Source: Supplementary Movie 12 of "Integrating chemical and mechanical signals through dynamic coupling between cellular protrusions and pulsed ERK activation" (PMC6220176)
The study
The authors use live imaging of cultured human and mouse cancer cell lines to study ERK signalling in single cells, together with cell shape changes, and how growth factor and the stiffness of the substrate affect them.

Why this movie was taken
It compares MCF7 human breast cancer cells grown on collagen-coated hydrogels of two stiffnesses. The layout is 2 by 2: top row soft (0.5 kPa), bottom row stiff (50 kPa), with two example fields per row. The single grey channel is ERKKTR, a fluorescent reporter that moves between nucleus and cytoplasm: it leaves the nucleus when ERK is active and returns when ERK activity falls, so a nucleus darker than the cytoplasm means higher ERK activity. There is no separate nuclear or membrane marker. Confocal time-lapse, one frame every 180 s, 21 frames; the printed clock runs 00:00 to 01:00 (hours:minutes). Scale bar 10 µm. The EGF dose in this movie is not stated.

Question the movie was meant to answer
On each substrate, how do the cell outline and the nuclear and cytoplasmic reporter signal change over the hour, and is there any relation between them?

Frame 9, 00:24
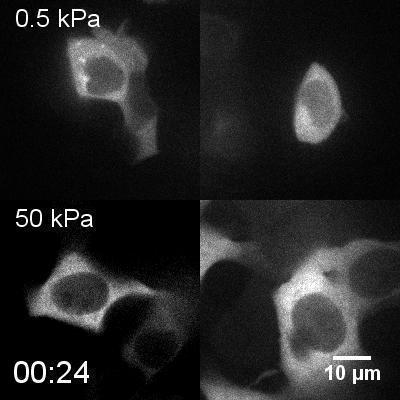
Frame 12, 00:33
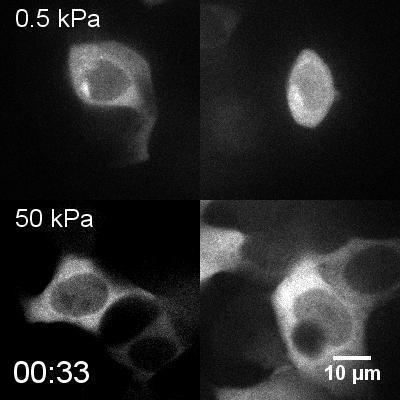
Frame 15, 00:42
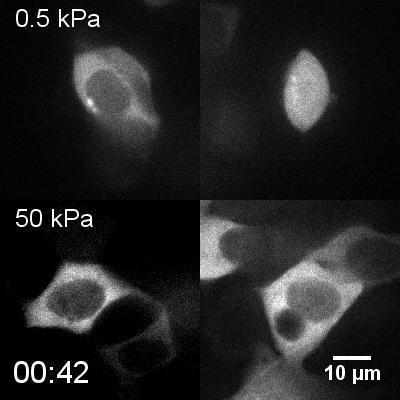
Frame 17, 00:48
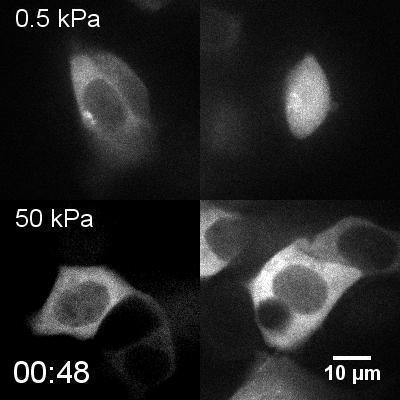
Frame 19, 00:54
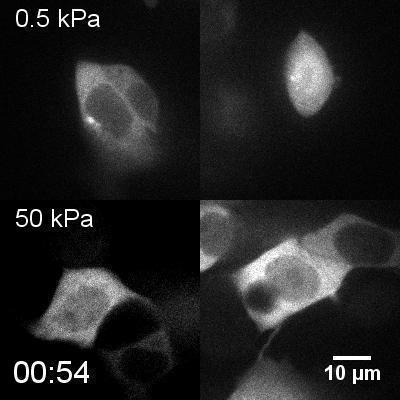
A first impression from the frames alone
A round reporter-free body about 8 µm wide appears after the ERK rise, first overlaps the nucleus, then sits in the cytoplasm beside it. Frames: nothing distinct is seen there at 00:15-00:18. A shadow appears at 00:21, becomes a sharp dark disc by 00:30-00:33, lies mostly beside the nucleus by 00:42, and persists to 01:00 with roughly constant size. It is darker than the reporter-depleted nucleus, so it excludes ERKKTR more fully than a nucleus does. Established: MCF7 cells undergo entosis, and growth factors can drive macropinocytosis and vacuole formation. Inference: it is a large vacuole, an engulfed cell or remnant, or an invagination from an unlabelled neighbour. Its appearance within about 10 min of peak ERK might be linked to the same stimulus or might be coincidence.

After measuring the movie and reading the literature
Dark vacuole-like ball appears beside one nucleus
In 1 of 4 main cells filmed, a dark ball about 8 µm wide comes to press on the nucleus; its early blurred shadow suggests it moved into the imaged slice, but without images at other depths it cannot be shown to have existed before the ERK rise.

What cannot be settled comes first. This is one body in one of four main cells, seen in one optical plane with one cytosolic reporter. No z-stack, DNA, membrane or fluid dye is available, so whether the body existed before the ERK rise, and what it is, are inferences.

The body itself is real. On the 50 kPa gel a round, reporter-poor object about 8 µm wide is visible from 00:21, sharp from 00:30, moves with the cell and remains at 01:00. In frames 11-19 its core is 0.28-0.50 of nuclear brightness. The nucleus looks notched beside it.

Its sudden appearance need not mean it was made then. In frame 8 it darkens cytoplasm only by about half, while the part shared with the nucleus is darkest. A blurred-section model puts such a shadow 3-5 µm off plane, under assumed geometry and blur. Its edge is blurrier than the nuclear edge in that frame and sharpens later, and a faint dip in the same place is already present at 00:18. I therefore favour entry into the plane, by cell movement or focus drift, at about 65%. Some measurements point the other way or are weak. Half-maximum width rises from 6.1 to 8.0 µm in frames 8-12, although erf fits over the same frames stay at 8.2-8.9 µm. The blur trend is uneven. The model was not compared with a growing void. Panel sharpness could not separate stage drift from cell movement.

A vacuole or intracytoplasmic lumen is the most likely identity. MCF-7 cells can contain enclosed pseudolumina. Cell-in-cell structures with crescent outer nuclei occur in 1.5-2% of MCF7 cells in monolayers, but a fresh inner cell should be larger. A pocket from the unlabelled neighbour is not excluded, because the rim thins to 52-63 in frames 17-19 before reading 115-134 in frames 20-21.

A link with ERK is untested and unsupported. The other three main cells show no such body by eye. Sampled frames of five other movies show no equivalent (0 of 5), though small dark spots occur in Movies 4 and 10, and none is a matched recording. The source text and Fig. 6 do not mention or show this body. What is left as new is one live, unidentified example of a known kind of structure. A z-stack from time zero with membrane, DNA and fluid dyes would decide.

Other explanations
Timing rival: formed or swelled during the movie (macropinosome, fusion, osmotic swelling), about 25%; about 10% left for a mixture. For: EGF can drive macropinocytosis (established), no body in plane before, half-maximum diameter rises. Against: erf diameter flat at 8.2-8.9 µm, two-level shadow, no precursors seen; 8 µm would be a very large macropinosome (established knowledge). EGF dose in this movie is not stated.
Identity rivals: (a) unlabelled inner cell or entotic remnant, about 20%. For: MCF7 monolayers show 1.5-2% entosis with crescent outer nuclei. Against: a fresh inner cell keeps suspended-cell size, larger than 8 µm; no inner structure seen. Unlabelled contents cannot be told from fluid.
(b) Invagination from the unlabelled neighbour or a pocket open out of plane, about 15%. For: rim thins to 52-63 in frames 17-19. Against: rim stays above outside level and is 115-134 in frames 20-21.
(c) Nuclear lobe or herniation, about 4%. Against: much darker than the nucleus and separated from it by brighter signal in places only briefly; clearest in frame 15.
(d) Display or compression artefact, about 1%. Against: follows the cell for 14 frames.
Stage drift against cell movement as the cause of entry: not separable.

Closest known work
Nearest opened: PMC2033533 (passages). Same: intracellular pseudolumina enclosed in MCF-7 cytoplasm, frequent with myoepithelial cells plus relaxin, only occasional without relaxin. Differs: fixed electron microscopy, no ERK reporter.
PMC5624876 (passages): MCF7 and A431 monolayers, round inner cell in a large vacuole, crescent outer nucleus, 1.5-2% of cells. Differs: inner cells demonstrated; first stage about 1 h.
PMC13547361 (passages): vacuolar apical compartments in MDCK, 1-2 µm ezrin vacuoles in cysts; its reference list has a 1993 paper on these in MCF-7 and T47D, which I did not open. Differs: smaller, lumen formation.
PMC12524069 (passages): MEK inhibitors did not selectively alter MCF7 entosis; says MCF7 entosis occurs under matrix-deprived conditions.
PMC7587381 (abstract opening only): drug-induced vacuolation in MCF-7; no drug stated here.
Left as new: only a live example in one ERKKTR cell, without identification.

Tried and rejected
Growth test: inconclusive, because erf fits show no trend while half-maximum widths rise 6.1 to 8.0 µm in frames 8-12; the latter cross the two-level nuclear side, and the former vary widely between sectors.
Early dark-patch search, frames 1-7: the local minimum gave nothing decisive; the octant test gave a dip in frame 7 only, and failed in frame 5, where the threshold merged nucleus and outside.
Panel sharpness as a test of stage drift: not decisive.
Core intensity to tell fluid from an unlabelled cell: 32-46 against about 20-27, a gap that out-of-focus haze could fill, so not decisive.
Half-maximum values in frames 1-7 have no body to measure and pick up the cell or nuclear edge.
Not run: a growing-void model, full-frame review of the other movies, a measured ERK time course in all four cells.

